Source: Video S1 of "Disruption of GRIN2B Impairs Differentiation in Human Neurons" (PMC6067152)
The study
The authors make forebrain neural progenitor cells (NPCs) and neurons from human induced pluripotent stem cells, with control, gene-edited or patient GRIN2B, and examine NMDA receptors and differentiation.

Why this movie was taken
To test control NPCs, with unedited GRIN2B, for functional NMDA receptors. Single greyscale panel of a live culture loaded with the calcium indicator Fluo4 (brighter when intracellular calcium rises). Widefield or similar imaging on a Zeiss Axio Observer Z1. Methods: one picture every 400 ms for 5 min, vehicle added at picture 120 and NMDA (2 µM final) at picture 240; the file has about 354 distinct frames, so it may not cover the whole recording. The vehicle is given as culture medium in the methods and DMSO in the legend. An "NMDA" label is at top left in the last frame. No clock or scale bar is seen in the first and last frames.

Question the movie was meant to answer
Does Fluo4 signal change after vehicle or NMDA is added, and if so when, in which cells and for how long?

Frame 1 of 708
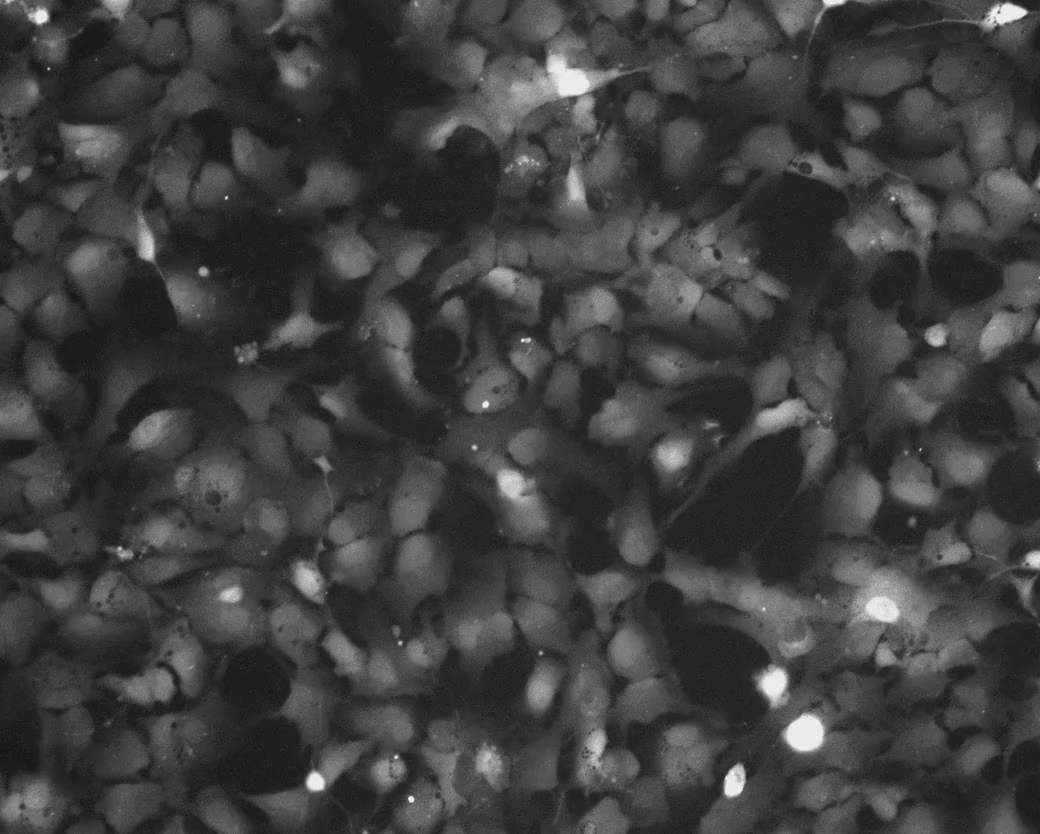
These control neural progenitors are at unstimulated baseline, before vehicle or NMDA. They form a nearly confluent sheet of closely packed, mostly polygonal or rounded cells with cell-free gaps, and most show dim to moderate Fluo4 signal, consistent with low resting calcium. In cells generally, membrane pumps and exchangers expel calcium and the endoplasmic reticulum stores it, so opening even a few channels can raise the cytosolic level sharply.

The experiment asks whether NMDA receptors are present and working. NMDA acts at the GluN2 subunits, including GluN2B from GRIN2B, while glycine or D-serine must occupy GluN1. Magnesium can still block the pore until the membrane depolarizes, so weak responses would not prove the receptors absent. The vehicle step controls for mechanical and solvent effects.

The culture is mixed: a few bright, small cell bodies extend long, thin processes and are probably progenitors already differentiating into neurons, perhaps the likeliest early responders. Several compact, rounded cells are intensely bright; they may be dying and calcium-overloaded, detaching or in mitosis, or simply thicker and more dye-loaded. Because Fluo4 is not ratiometric, one frame cannot separate calcium from dye content; each cell's change over time will be the evidence.

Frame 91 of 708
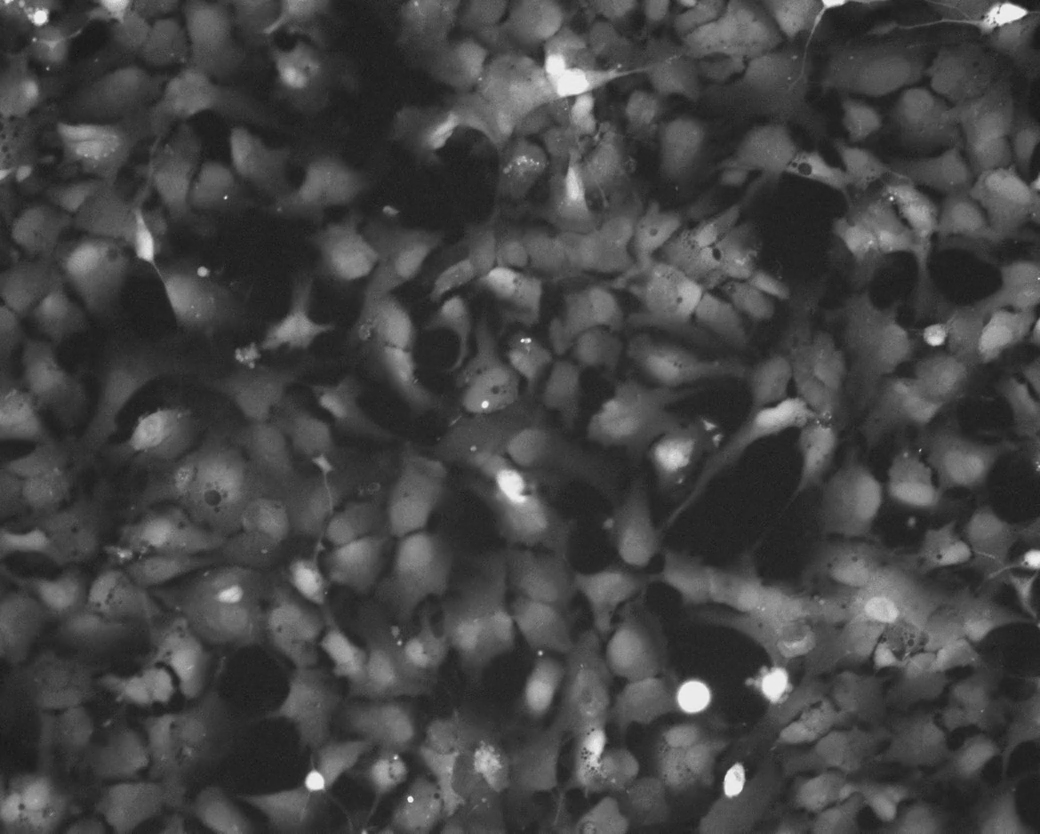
The sheet is still at baseline, about 36 s in if one frame number is one picture, so changes here are spontaneous. The clearest is in a flattened cell beside the lower gap: its brightly outlined oval nucleus and, less strongly, the surrounding cytoplasm dim progressively, while most neighbours change little apart from a slow upward creep of roughly 10% across the sheet. The dimming is probably the falling phase of a calcium transient already under way at the start, as pumps return calcium to the endoplasmic reticulum or out of the cell. Calcium passes through nuclear pores, so the nucleus can share the signal. Dye leakage is less likely but not excluded. The creep could be light stress or a slow change in dye or focus.

A small cell body next to the bright process-bearing cell near the top brightens slightly, hinting at a separate calcium rise.

The brightest round cell glides about three diameters over the sheet, far too fast for crawling, so it is detached and carried by fluid. A neighbouring bright cell changes its knobbly outline, suggesting blebbing and perhaps death. NMDA responses must therefore exceed this background activity.

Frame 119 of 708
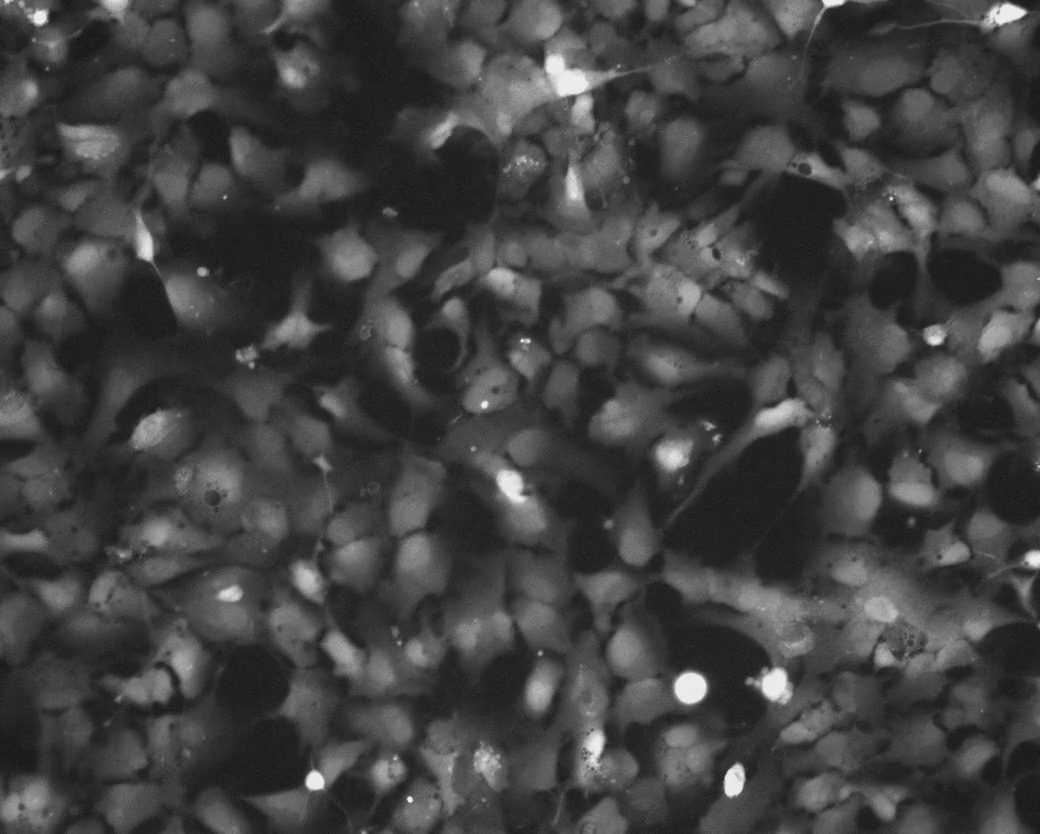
The culture is still at baseline, about 48 s in and on the brink of the vehicle step, and no coordinated calcium rise appears across the sheet. The flattened cell beside the lower gap continues to lose Fluo4 signal, with its nucleus now standing out less from the cytoplasm, while most neighbours stay level. A decline lasting more than 40 s fits slow calcium clearance better than the brief calcium signal of a single action potential. In differentiating human midbrain stem cells, spontaneous transients depended on both stored and extracellular calcium (PMC5671755), but this movie cannot identify the source here.

The bright process-bearing cells hold steady, so no burst of neuron-like firing is evident. The detached round cell has nearly stopped, drifting only a fraction of its diameter, while the knobbly cell beside it keeps remodelling its small protrusions, supporting blebbing. Its sustained brightness may reflect calcium overload or concentrated dye, so it is a poor reporter of receptor activity.

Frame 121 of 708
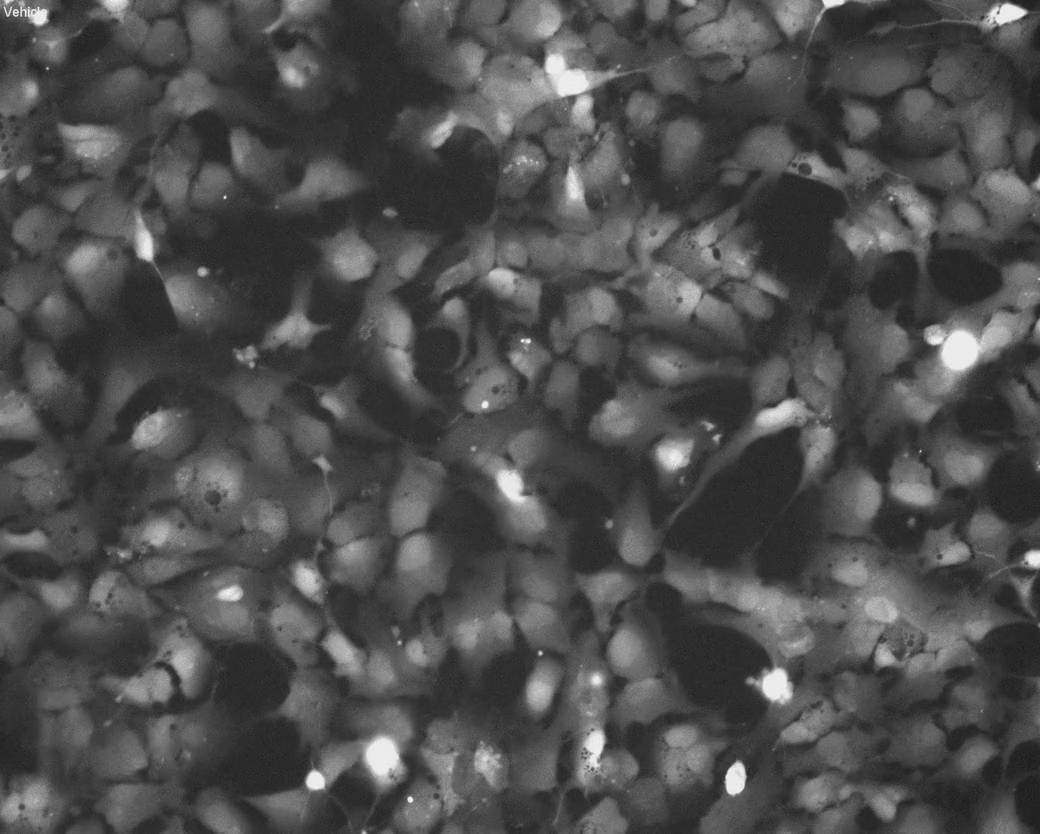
The culture now receives vehicle, and its first effect is mechanical: fluid flow rearranges loose cells, while the attached progenitors show no coordinated calcium rise. The detached round cell leaves its place within one frame step, and bright rounded bodies appear over the sheet in two distant places. These could include the same cell or others washed in, so their arrival is not a Fluo4 response. The blebbing cell stays put, suggesting that it remains attached.

The process-bearing cells and most sheet cells keep their relative brightness. The signal over cell-free gaps lifts by about a third in the same step, so the general brightening is probably background light, dye in the medium or a slight focus shift rather than calcium entry. The lack of an immediate response argues against a fast effect of flow or solvent, but slower store release could still follow. The label's arrival here, where the vehicle was due at picture 120, places this step at about 48 s.

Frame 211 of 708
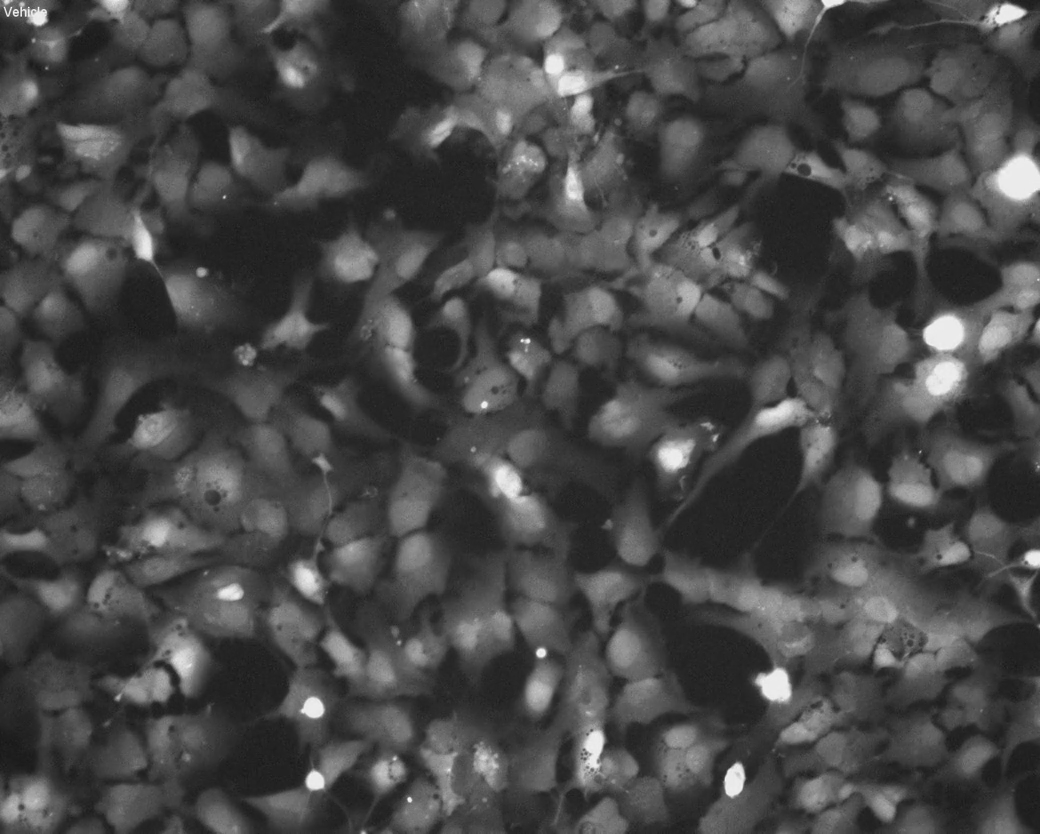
Vehicle still triggers no coordinated calcium rise, but one attached progenitor answers it or fires by chance. Beneath the round cell that landed in the right half, a dim flat cell lights up in place: its lumpy oval nucleus climbs to near saturation over roughly 20 s, and the surrounding cytoplasm brightens more weakly. Its outline was already visible before the vehicle, so this is probably a slow calcium transient, spontaneous or provoked by the landing cell, rather than debris coming into focus.

Most other attached progenitors hold their Fluo4 signal, and the lift over the cell-free gaps has faded, supporting a background effect. The process-bearing cell body near the top begins to dim late in this interval, while its rounded neighbour stays bright. Calcium clearance after earlier activity is probable, though a small focus change could contribute.

The other large increases involve loose cells. One round cell drifts with a smaller bright body, slowing and appearing smaller and sharper, as if settling, and another arrives abruptly at the edge of the view. Later NMDA responses should be judged in stationary cells and against such single transients.

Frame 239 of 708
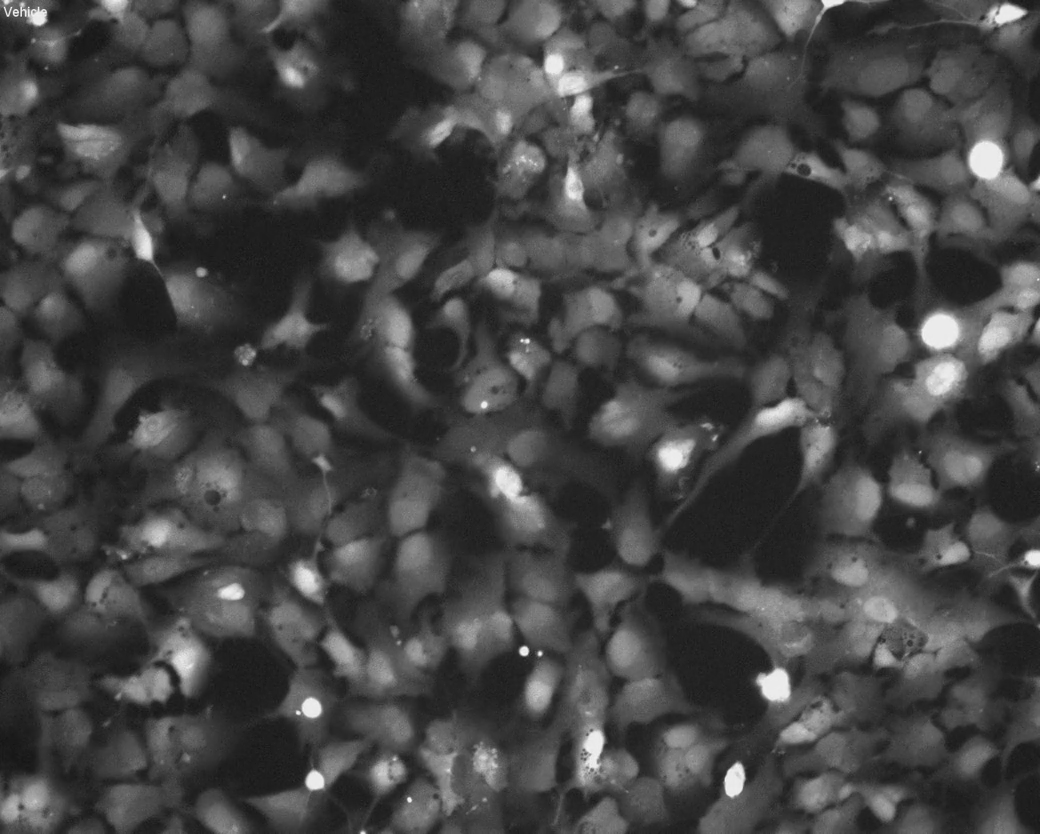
The attached progenitors remain without a collective response through what is probably the last of the vehicle period: no neighbouring group or wave of cells gains Fluo4 signal, and the process-bearing cells show no burst. This makes a delayed response to flow or solvent less likely and gives the baseline for NMDA. It does not test the receptors, because the vehicle supplies no added NMDA.

Single cells are not all quiet. The attached cell that fired during the vehicle period keeps a bright, lumpy nucleus that eases only slightly, so its calcium stays raised for tens of seconds. The flattened cell beside the lower gap stops dimming and regains a little nuclear signal, as if calcium supply and clearance were near balance. Both must be allowed for when judging NMDA.

The round cell that entered at the edge drifts steadily by roughly one diameter and looks slightly smaller and crisper, consistent with settling. With one frame number per picture, this frame is near 96 s.

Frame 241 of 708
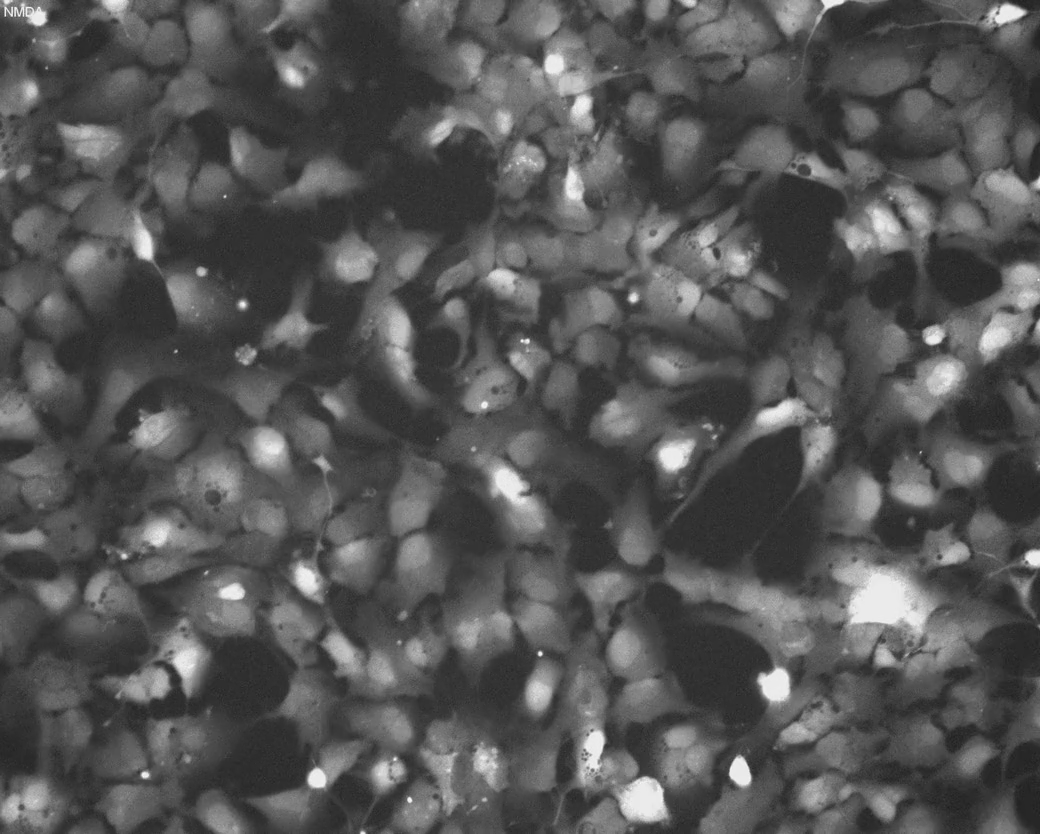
NMDA has just been added, and calcium floods a few separate attached progenitors within one frame step (at most 0.8 s), without a wave crossing the sheet. The flattened cell beside the lower gap, already active at baseline, saturates across its nucleus and much of its cytoplasm. Near the lower edge, a cell that was among the dimmest fills with signal out to the same outline it had before. In the left half, another dim cell gains a bright, rounded centre. Because all three match cells already in place, landed debris is unlikely.

If NMDA receptors are responsible, agonist binding has probably opened their pores to calcium, perhaps amplified by depolarization or store release. Flow is a rival: round loose cells vanish or shift and the gaps lift again, more than with vehicle. But the vehicle's flow gave no such sudden surge in attached cells. Most progenitors stay near baseline, and the process-bearing cell body near the top dims sharply, against my early-responder guess. The NMDA label, where picture 240 was due, supports the timing.

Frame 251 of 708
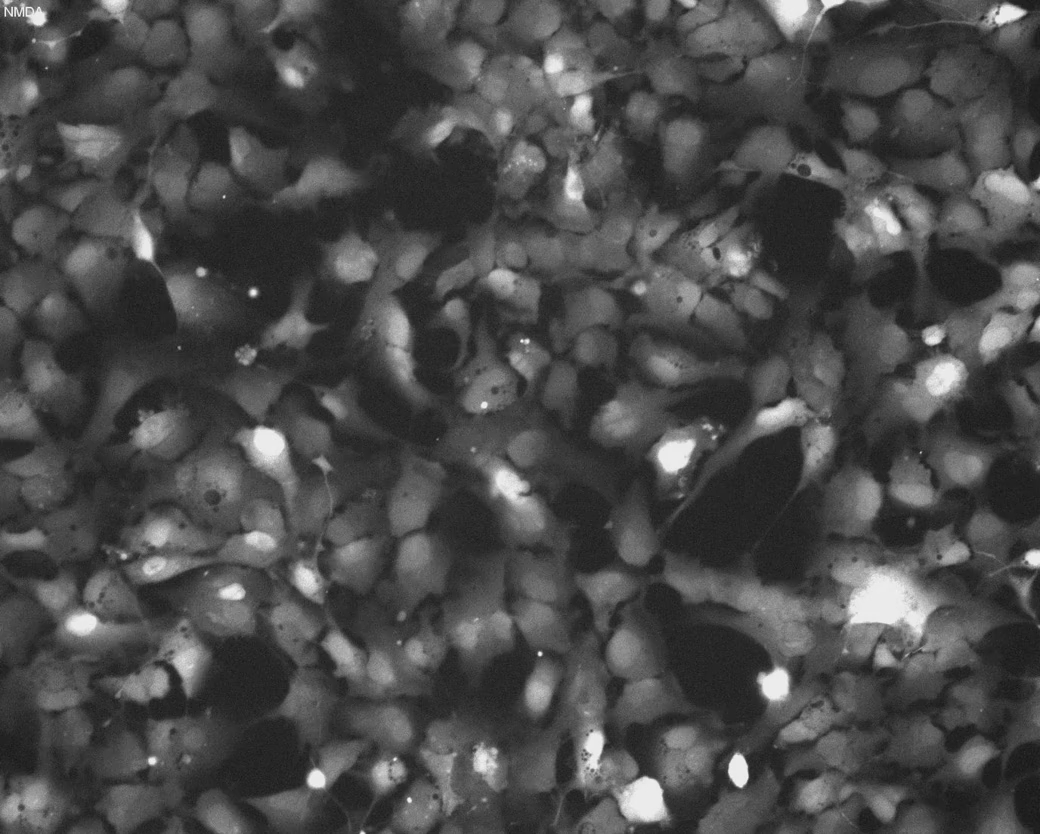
NMDA, or something it sets off, is now raising calcium in scattered attached progenitors, one after another. In the left half, the cell that had just begun to brighten proves to be tapered and completes its rise within about one second of the addition, its signal spreading along the narrow extension. A neighbour a few cells away follows almost at once, then two more by about 3 and 4 s. All stay bright and in place, as do the two cells that flooded first. A cell at the upper edge also brightens, while most of the sheet stays near baseline.

The strongest signal often fills a rounded centre, probably the nucleus and the thick cell body around it. The recruitment order does not follow distance from the first cell, arguing against a simple spreading wave. Uneven NMDA mixing, receptor number or membrane voltage could stagger the onsets; released glutamate or ATP is possible. Vehicle was followed by only one slow attached-cell transient, favouring NMDA over flow, but without a receptor blocker spontaneous activity remains possible.

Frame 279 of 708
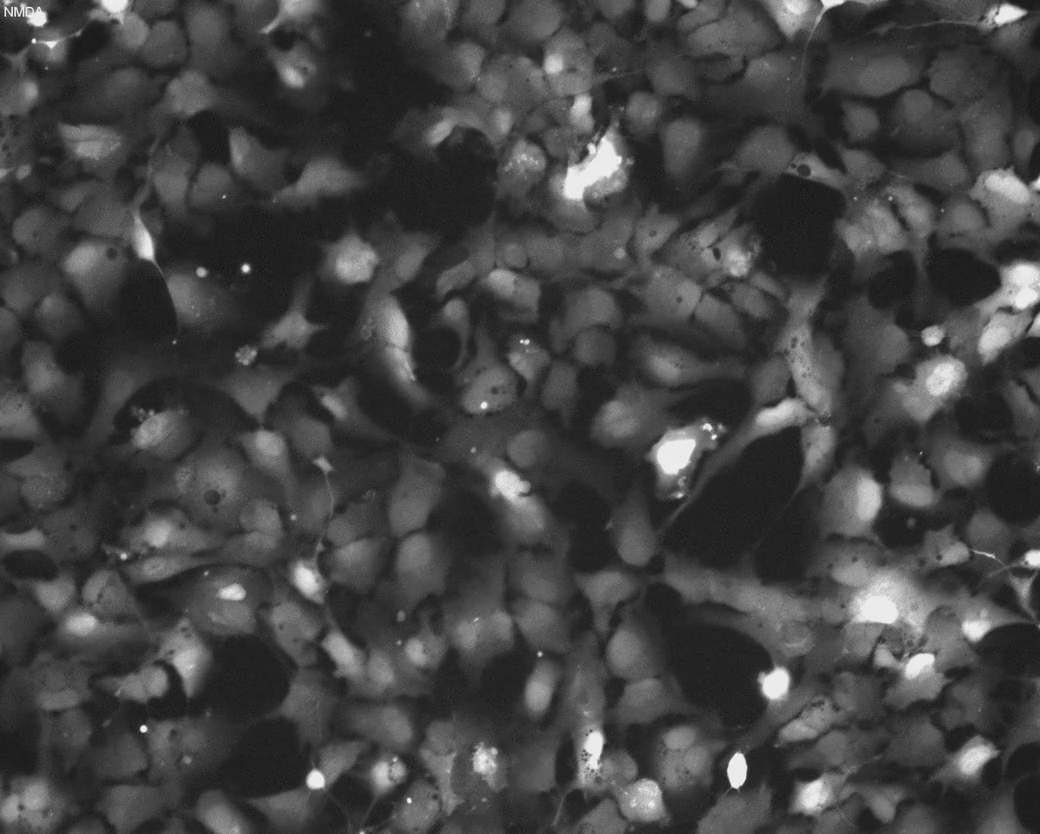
The progenitor sheet is passing its calcium activity from one scattered set of cells to another: the early responders recover while new cells fire. The tapered cell on the left stays above half its peak for roughly 10 s (if one frame is one picture), then falls close to baseline, and its bright neighbours dim too, as pumps probably clear the calcium. The flooded cell near the lower edge fades to reveal bright granules, and in the flattened cell the cytoplasm clears first while the nucleus stays saturated.

A lumpy cell in the upper middle rises to saturation within about 3 s, along with the small cell body beside it, but only some 12 s after the addition. An elongated cell between two gaps lights along its whole length, and several cells toward the lower right also rise.

NMDA receptors open within milliseconds, so such late onsets suggest slow mixing, store release or secondary signals. The dose is also low: in cultured cortical neurons half-maximal current needs about 25 µM NMDA (PMC9496625), against 2 µM here. Recovery with NMDA presumably still present could reflect desensitization or self-limiting store release; spontaneous transients remain possible.

